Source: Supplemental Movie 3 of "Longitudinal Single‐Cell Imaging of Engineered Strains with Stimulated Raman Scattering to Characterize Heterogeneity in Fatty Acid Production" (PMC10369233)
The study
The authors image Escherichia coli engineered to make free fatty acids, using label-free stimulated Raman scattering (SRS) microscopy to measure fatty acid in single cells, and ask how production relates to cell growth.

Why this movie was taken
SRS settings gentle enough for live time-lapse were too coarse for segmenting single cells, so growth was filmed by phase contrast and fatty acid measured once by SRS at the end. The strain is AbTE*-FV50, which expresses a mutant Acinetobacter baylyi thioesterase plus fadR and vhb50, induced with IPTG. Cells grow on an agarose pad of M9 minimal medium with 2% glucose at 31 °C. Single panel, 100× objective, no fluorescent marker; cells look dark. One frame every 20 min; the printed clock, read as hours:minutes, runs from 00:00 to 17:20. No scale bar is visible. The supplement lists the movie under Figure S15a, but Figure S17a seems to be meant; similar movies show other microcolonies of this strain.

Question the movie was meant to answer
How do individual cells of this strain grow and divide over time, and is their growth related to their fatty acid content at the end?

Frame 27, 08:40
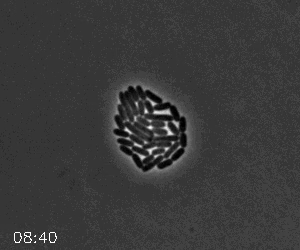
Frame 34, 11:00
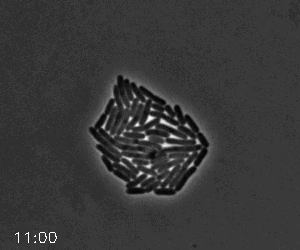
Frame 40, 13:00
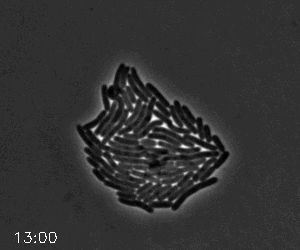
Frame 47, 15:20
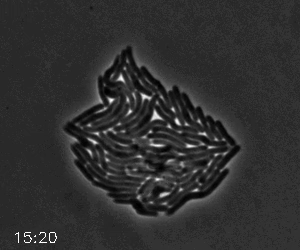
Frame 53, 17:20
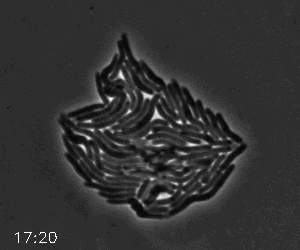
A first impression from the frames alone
One interior cell stays short, does not divide and slowly loses contrast. Seen: from 11:00 to about 14:20 this cell keeps nearly the same length, with bright pockets at both poles, while touching neighbours elongate. Its contrast then falls gradually over hours until only a grey haze remains by 17:20. A pale short cell in about the same place can be tentatively followed back to 08:40-09:40, so paleness may precede the arrest. Inference: slow loss of dry mass through a damaged envelope, rather than sudden lysis, is plausible in a fatty acid producer. Displacement out of focus or burial is the alternative.

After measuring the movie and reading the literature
One stalled cell fades inside a bacterial colony
In one colony of fatty-acid-making E. coli, a single pale inner cell (1 of 1 followed) stays about 2 µm long for over four and a half hours while its neighbours lengthen, and then fades to a grey haze; whether it is dying or being buried by its neighbours was not tested.

A bacterium that stops growing in a crowded colony may be dying, or may be pushed out of sight. The tests that would decide (a z-stack, a membrane dye, repeated SRS, a non-producing control) are not in these data, so this report confirms what is seen and leaves the cause open.

One cell was followed in one movie. It is a pale oval just under a set of curved rods, with a bright pocket at each pole. From 11:00 to 15:40 its length stays at 13-16 pixels, about 2 µm, while the rod above it had grown from about 12 to 21 pixels by 10:40. It can probably be traced back to 07:40 without a division, but the link at 10:00-10:40 is weak and earlier lengths are too noisy to show arrest. Not dividing is ordinary here: the paper's own traces show few divisions after about ten hours. Failing to lengthen is less common, though the paper plots a few such traces.

The fading is real but modest until late. Display brightness drifts, so I ranked the cell against nearby cell axes. Between 07:40 and 13:00 about 12-22% of those pixels were brighter; by 14:20, 8%; from 15:00, 3-4%. Some measurements are less kind: the absolute grey level is nearly flat until 15:00, the side edges are weak and erratic, curvature gives no consistent step, and a few other spots end as bright.

Slow loss of density in an arrested cell is my preferred reading, at 45%, because the outline and poles remain visible for about three hours while the inside is pale. Burial or tilting is close behind at 40%: cells pile up beside it from about 09:20, it tilts against a neighbour, and E. coli colonies under agarose are known to start a second layer near their centre (PMC4208374).

The endpoint SRS of this colony (Figure S17a), matched by eye, shows dim but not absent protein at its place and no fatty-acid-rich body; droplets lie near one pole and bright bands just below. That speaks against a fully emptied ghost and does not support its own fatty acid as the cause.

By eye, 0 of 2 sister movies show a clear equivalent; wild type could not be tested. I found no mention of fading in the paper. Membrane damage in some fatty-acid-producing E. coli is known (PMC3549993). What remains new is one cell's time course.

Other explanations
1. Mechanical displacement, tilting or burial as the colony centre becomes multilayered (about 40%). For: dark overlaps beside it from 09:20; tilting against a hooked neighbour at 10:00-10:40; edges blur as it fades; weak side-edge contrast; protein signal not absent; E. coli colonies under agarose start a second layer near the centre (PMC4208374). Against: visible oval outline with pole pockets for about 3 h while pale, and no dark overlap on top of it. Untested without a z-stack.

2. Phase halo/shade-off and display scaling (about 5% as the full cause). For: background drifts from 138 to about 46 and the core's absolute grey level is flat until frame 46. Against: rank among nearby cell axes changes too.

3. Healthy dormant cell (about 10%, with or without partial defocus): explains constant length, not fading by itself.

Separately, an identity switch at frames 31-33 (about 15-20%) would undo only the history before 11:00.

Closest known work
Nearest: PMC3549993 (opened). Thioesterase-expressing E. coli lose membrane integrity: 75.5% intact by SYTOX Green at 8 h, 14.4% with fabR deleted. Same: damage in a fraction of producing cells. Differs: another thioesterase, liquid culture, flow-cytometry snapshots. What is left as new here is only the time course of one arrested, fading cell, with cause untested.

PMC4208374 (opened): second layer starts near the centre of E. coli microcolonies for mechanical reasons. Same: place and overlap (the rival). Differs: no fading arrested cell in the passages read.

PMC5738893 (not opened, search listing): long non-growing single cells in microfluidics, in a persister/VBNC context.

PMC8372035 (not opened, search listing): single-cell lysis under beta-lactam, a mechanical rupture.

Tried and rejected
A two-stage fade with a step at 10:20-11:00 was considered and dropped: the curvature drop recovers by frame 46, and the rank shows no step. Constant length before 11:00 was dropped because readings jump between 10.8 and 16 px. Width scattered from 4 to 12 px, so swelling is not claimed. Segmentation of Movie S4 separated too few cells for a rate. Movie S1 is too coarse. SRS panels were matched by eye only.

